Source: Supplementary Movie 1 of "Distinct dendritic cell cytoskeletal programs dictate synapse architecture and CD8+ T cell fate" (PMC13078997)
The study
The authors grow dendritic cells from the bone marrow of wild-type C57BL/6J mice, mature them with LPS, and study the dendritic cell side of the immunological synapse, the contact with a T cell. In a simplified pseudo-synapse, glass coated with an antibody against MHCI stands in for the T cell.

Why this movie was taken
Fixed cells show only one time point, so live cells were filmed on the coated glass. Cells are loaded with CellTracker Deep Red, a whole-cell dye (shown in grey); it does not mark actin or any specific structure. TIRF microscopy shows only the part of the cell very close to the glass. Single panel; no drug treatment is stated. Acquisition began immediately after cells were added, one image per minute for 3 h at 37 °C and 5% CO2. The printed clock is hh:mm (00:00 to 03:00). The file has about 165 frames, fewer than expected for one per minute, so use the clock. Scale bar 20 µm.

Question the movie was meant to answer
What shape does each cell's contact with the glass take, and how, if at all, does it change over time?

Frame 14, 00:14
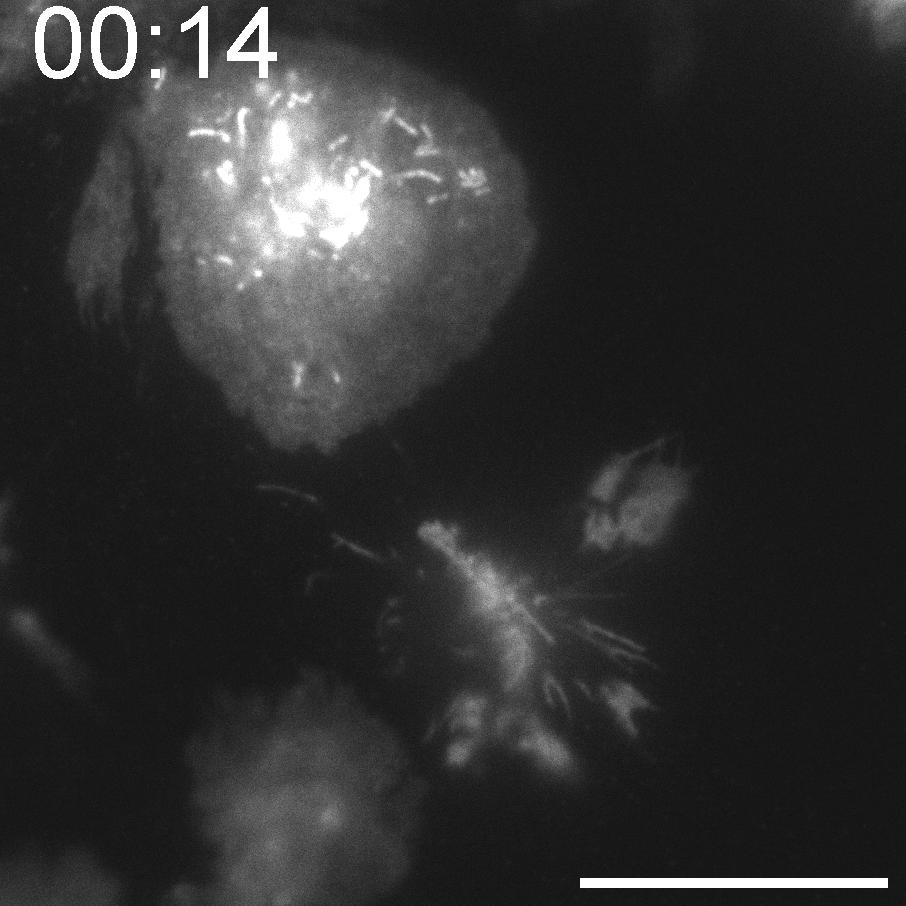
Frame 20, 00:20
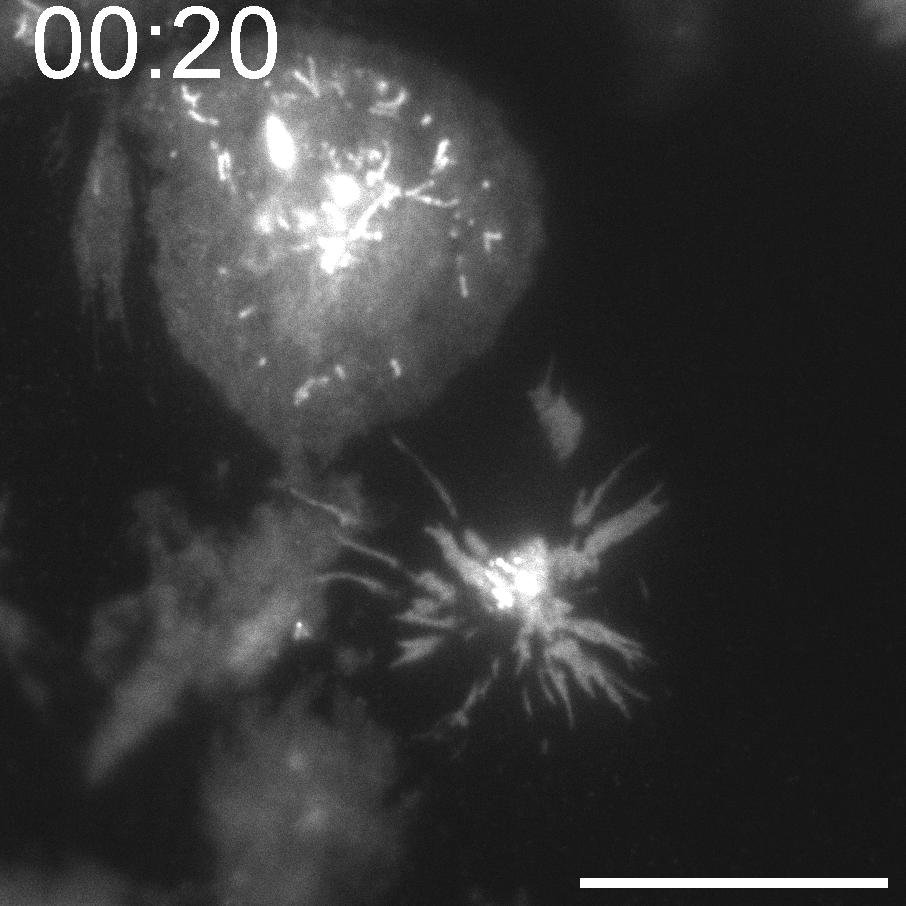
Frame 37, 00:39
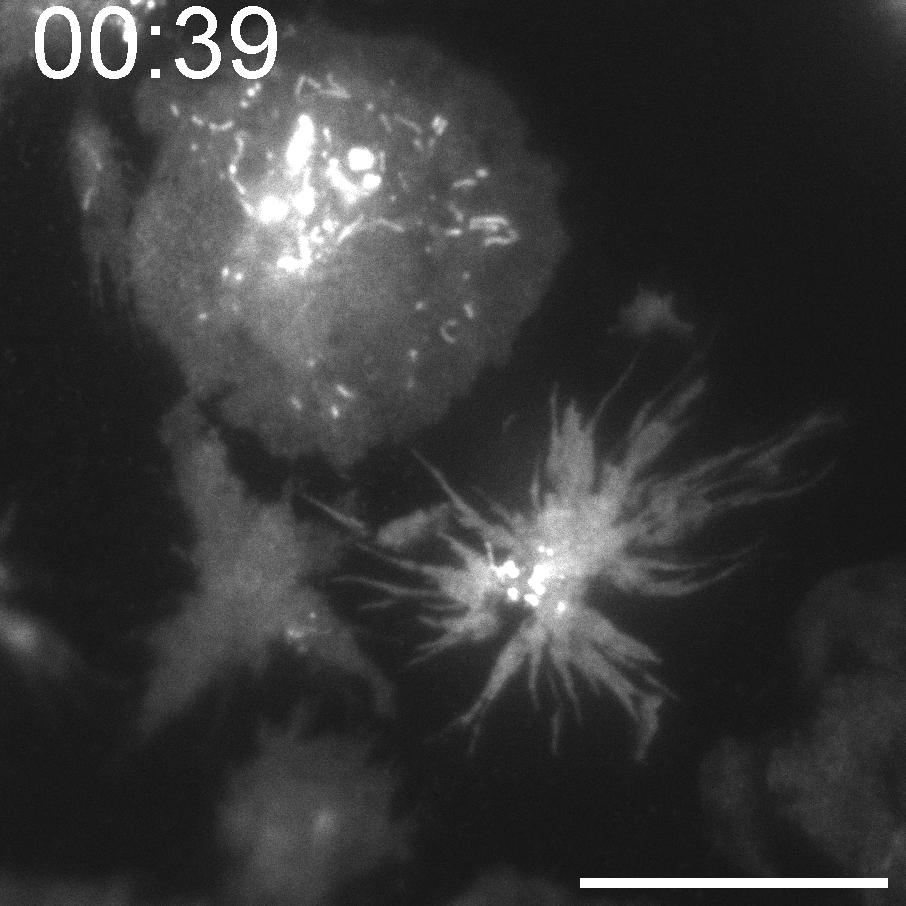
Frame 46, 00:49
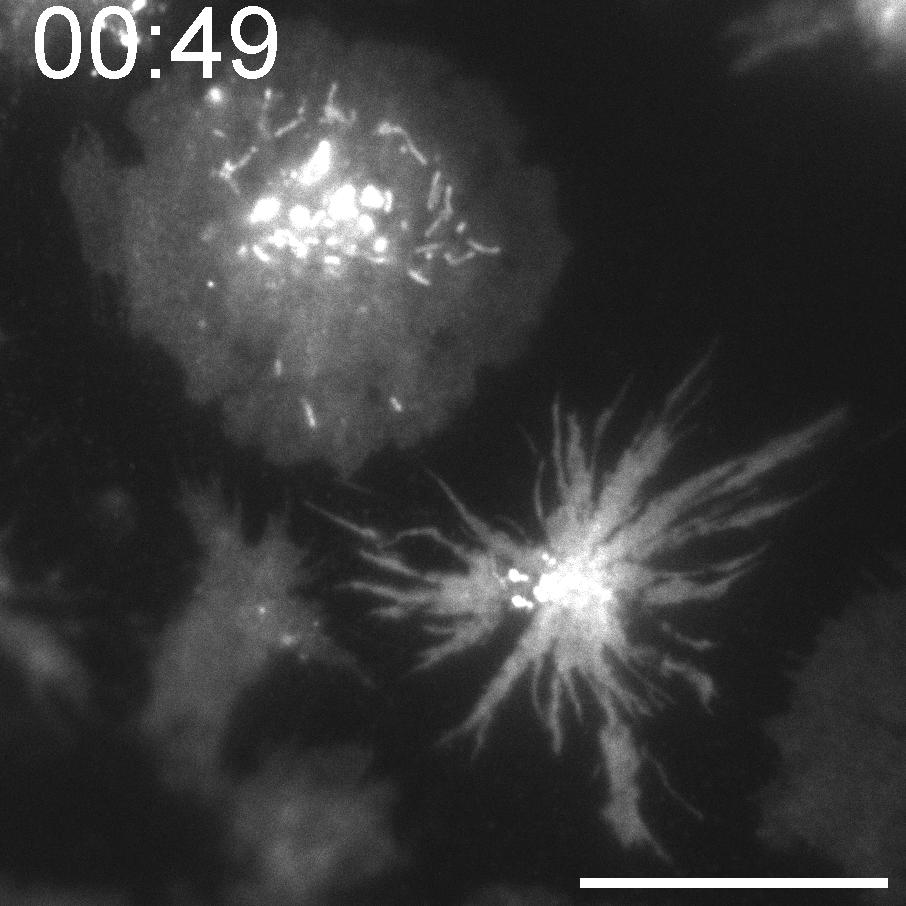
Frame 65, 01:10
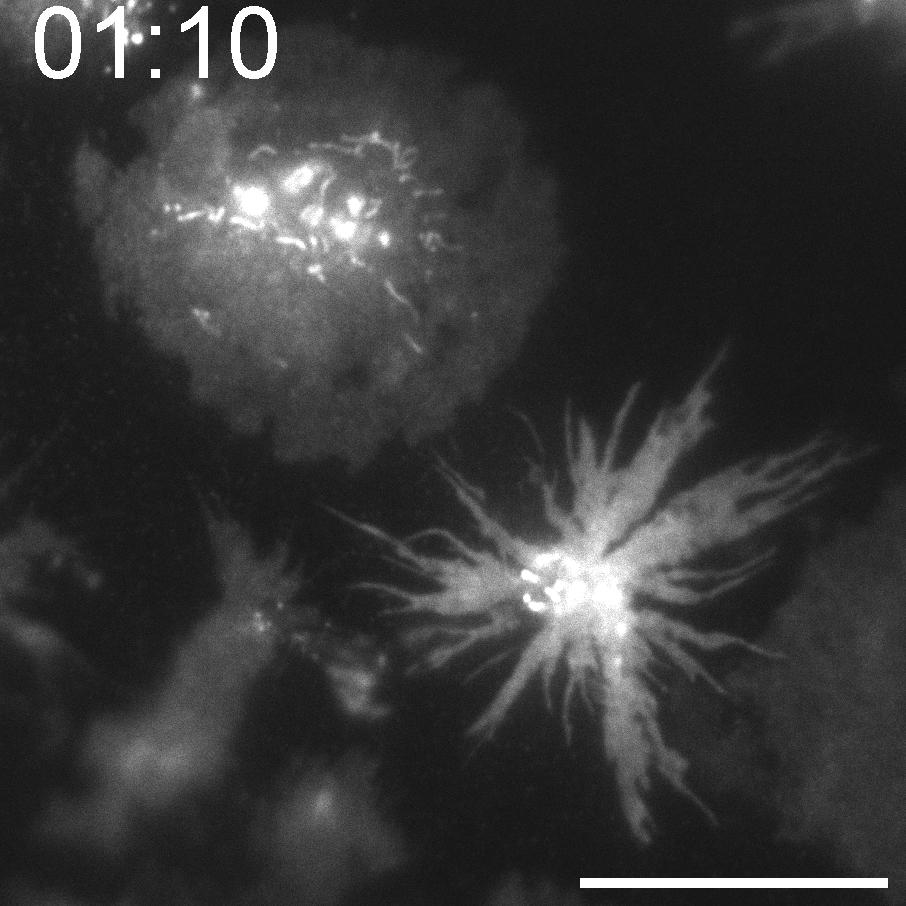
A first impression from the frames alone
Star contact keeps radial dark clefts for over 2.5 h and never zippers into a disc, while a neighbouring cell forms a filled disc within a minute. Seen: by 00:20 the cell has a hub with radial arms. Clefts between arms persist to 03:00 although arms widen, merge and split, and sheets that fill at the arm bases (02:43) reopen (03:00). The disc cell fills about 14 µm by 00:01 and never becomes star-like. Inference: if MHCI capture by a uniform coating were enough, narrow clefts bordered by contact on both sides should close. Persistent clefts suggest active resistance (actomyosin, stiff bundled folds or membrane recycling), or a heterogeneous cell state set at landing. The dye shows cytoplasm near the glass, so a cleft could also be attached membrane with little cytoplasm under it.

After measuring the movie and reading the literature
Star-shaped dendritic cell contact stays a star
In one movie, the one complete star-shaped dendritic cell keeps gaps between its arms for over two and a half hours while a neighbour on the same antibody-coated glass stays a filled disc, a stable pair that the paper itself describes, although a third cell in the same field does change shape.

What cannot be tested comes first: this movie has one complete star cell, one dye that fills the cytoplasm, and no second movie. It can show shape over time, not cause.

Seen: one dendritic cell is a filled disc 14 µm across at one minute and stays a rounded sheet. Another touches down at about 00:12-00:14 as patches and thin fingers, is radial within minutes, and is still a star at 03:00. Judged by the same valley test, the star has about three times as many dark valleys as the disc at 8-10 µm from its centre; after averaging three frames, the two do not overlap at 8 µm. So the contrast is real, for 1 of 1 star.

Two things narrow the claim. First, 'never zippers' holds only for the outline: the inner contact fills from 0.45 to 0.95 of the circle at 7 µm over about two hours, part of it hub glow, and the trend survives other thresholds and centres. Second, shape is not fixed for every cell in view: a neighbour goes from a broad sheet to a small spiky patch.

Are individual clefts long-lived? As a group, yes: 17 tracks exceed 60 frames against 4.0 expected from randomly rotated frames, and 5 exceed 100 against 0.2. Tracks over 30 frames show no excess, and half of the apparent angular drift is the cell itself moving. The filling and reopening at 02:43-03:00 can be seen, but the measured dip depends on where the centre is placed.

Inferred: the star cell brings a bias toward bundled fingers with little sheet-forming actin. The paper's fixed-cell data support this: more fascin in fireworks, and more fireworks when Arp2/3 is blocked. Sorted CD70high cells form fireworks in about two thirds of cases and CD70low in about a fifth, so the bias is strong but not absolute. The first reader's myosin idea is weakened by lower active myosin in fireworks but not excluded. Whether clefts are bare glass or thin attached membrane stays open.

The finding is the paper's own. Its text calls both forms stable for hours and the choice early, and Figure 1C shows these cells. Spreading by fingers without sheets is also known in fibroblasts lacking Arp3 or Rac. Only the cleft timing, in one cell, was not found in print. I score it low.

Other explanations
1. Actomyosin holding clefts open. For: an excess of long-lived clefts. Against: pMLC is lower in fireworks than in pancakes, a cell-level mean that does not exclude local contraction. Not tested: myosin inhibition. 0.1.
2. Clefts are attached membrane with little dye beneath. For: floors 8-17 grey levels above background, which hub glow also explains. Against: phalloidin images in Fig 1B/D show similar gaps, but actin is not a membrane label. Untested; can hold together with the main explanation. 0.15.
3. Patchy coating. For: coating uniformity was not measured. Against: inner gap sites had all been filled earlier, and the star moved while keeping its form (centroid moves about 2 µm after frame 46). 0.05.
4. Display, focus or measurement artefact. Against: with equal criteria and 3-frame averaging, star and disc valley counts do not overlap at r = 8. 0.03.
5. Slow conversion to a disc cut off by the end of filming. For: inner fill rises to about 02:00. Against: it then levels off at r = 7-9. 0.1.

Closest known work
Nearest: PMC13078997 (the source; opened, passages and figures): same cells, same stability claim, same idea of an early, cell-set choice, and an Arp2/3 test. Left as new: only cleft-level timing in one cell.
PMC7882613 (opened, passages): fibroblasts losing Arp3 lose lamellipodia but spread with numerous filopodia; same logic, different cell, fibronectin, forced depletion.
PMC3817791 (opened, passages): Rac-deficient fibroblasts spread by extending filopodia without lamellipodia; different cell.
PMC5404712 (opened, passages): LPS-matured BMDCs on bilayers with anti-MHCII/anti-ICAM-1; WASp loss gives a smaller, less stable synapse; no star/disc pair in the passages read.

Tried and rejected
First segmentation crashed. First polar analysis used a centre about 3.6 µm too low; its gap numbers were discarded and redone (redone 23, 28, 31). Star and disc were first counted with unequal criteria; the fair test shows a smaller but clear difference. Tracks over 30 frames: no excess over the null. 'Drifting arms': about half explained by cell movement. Late reopening as a measured event: depends on the chosen centre. Whole-frame phase correlation gave inconsistent shifts and was not used. Literature searches found no closer star/disc pair; that does not show absence.

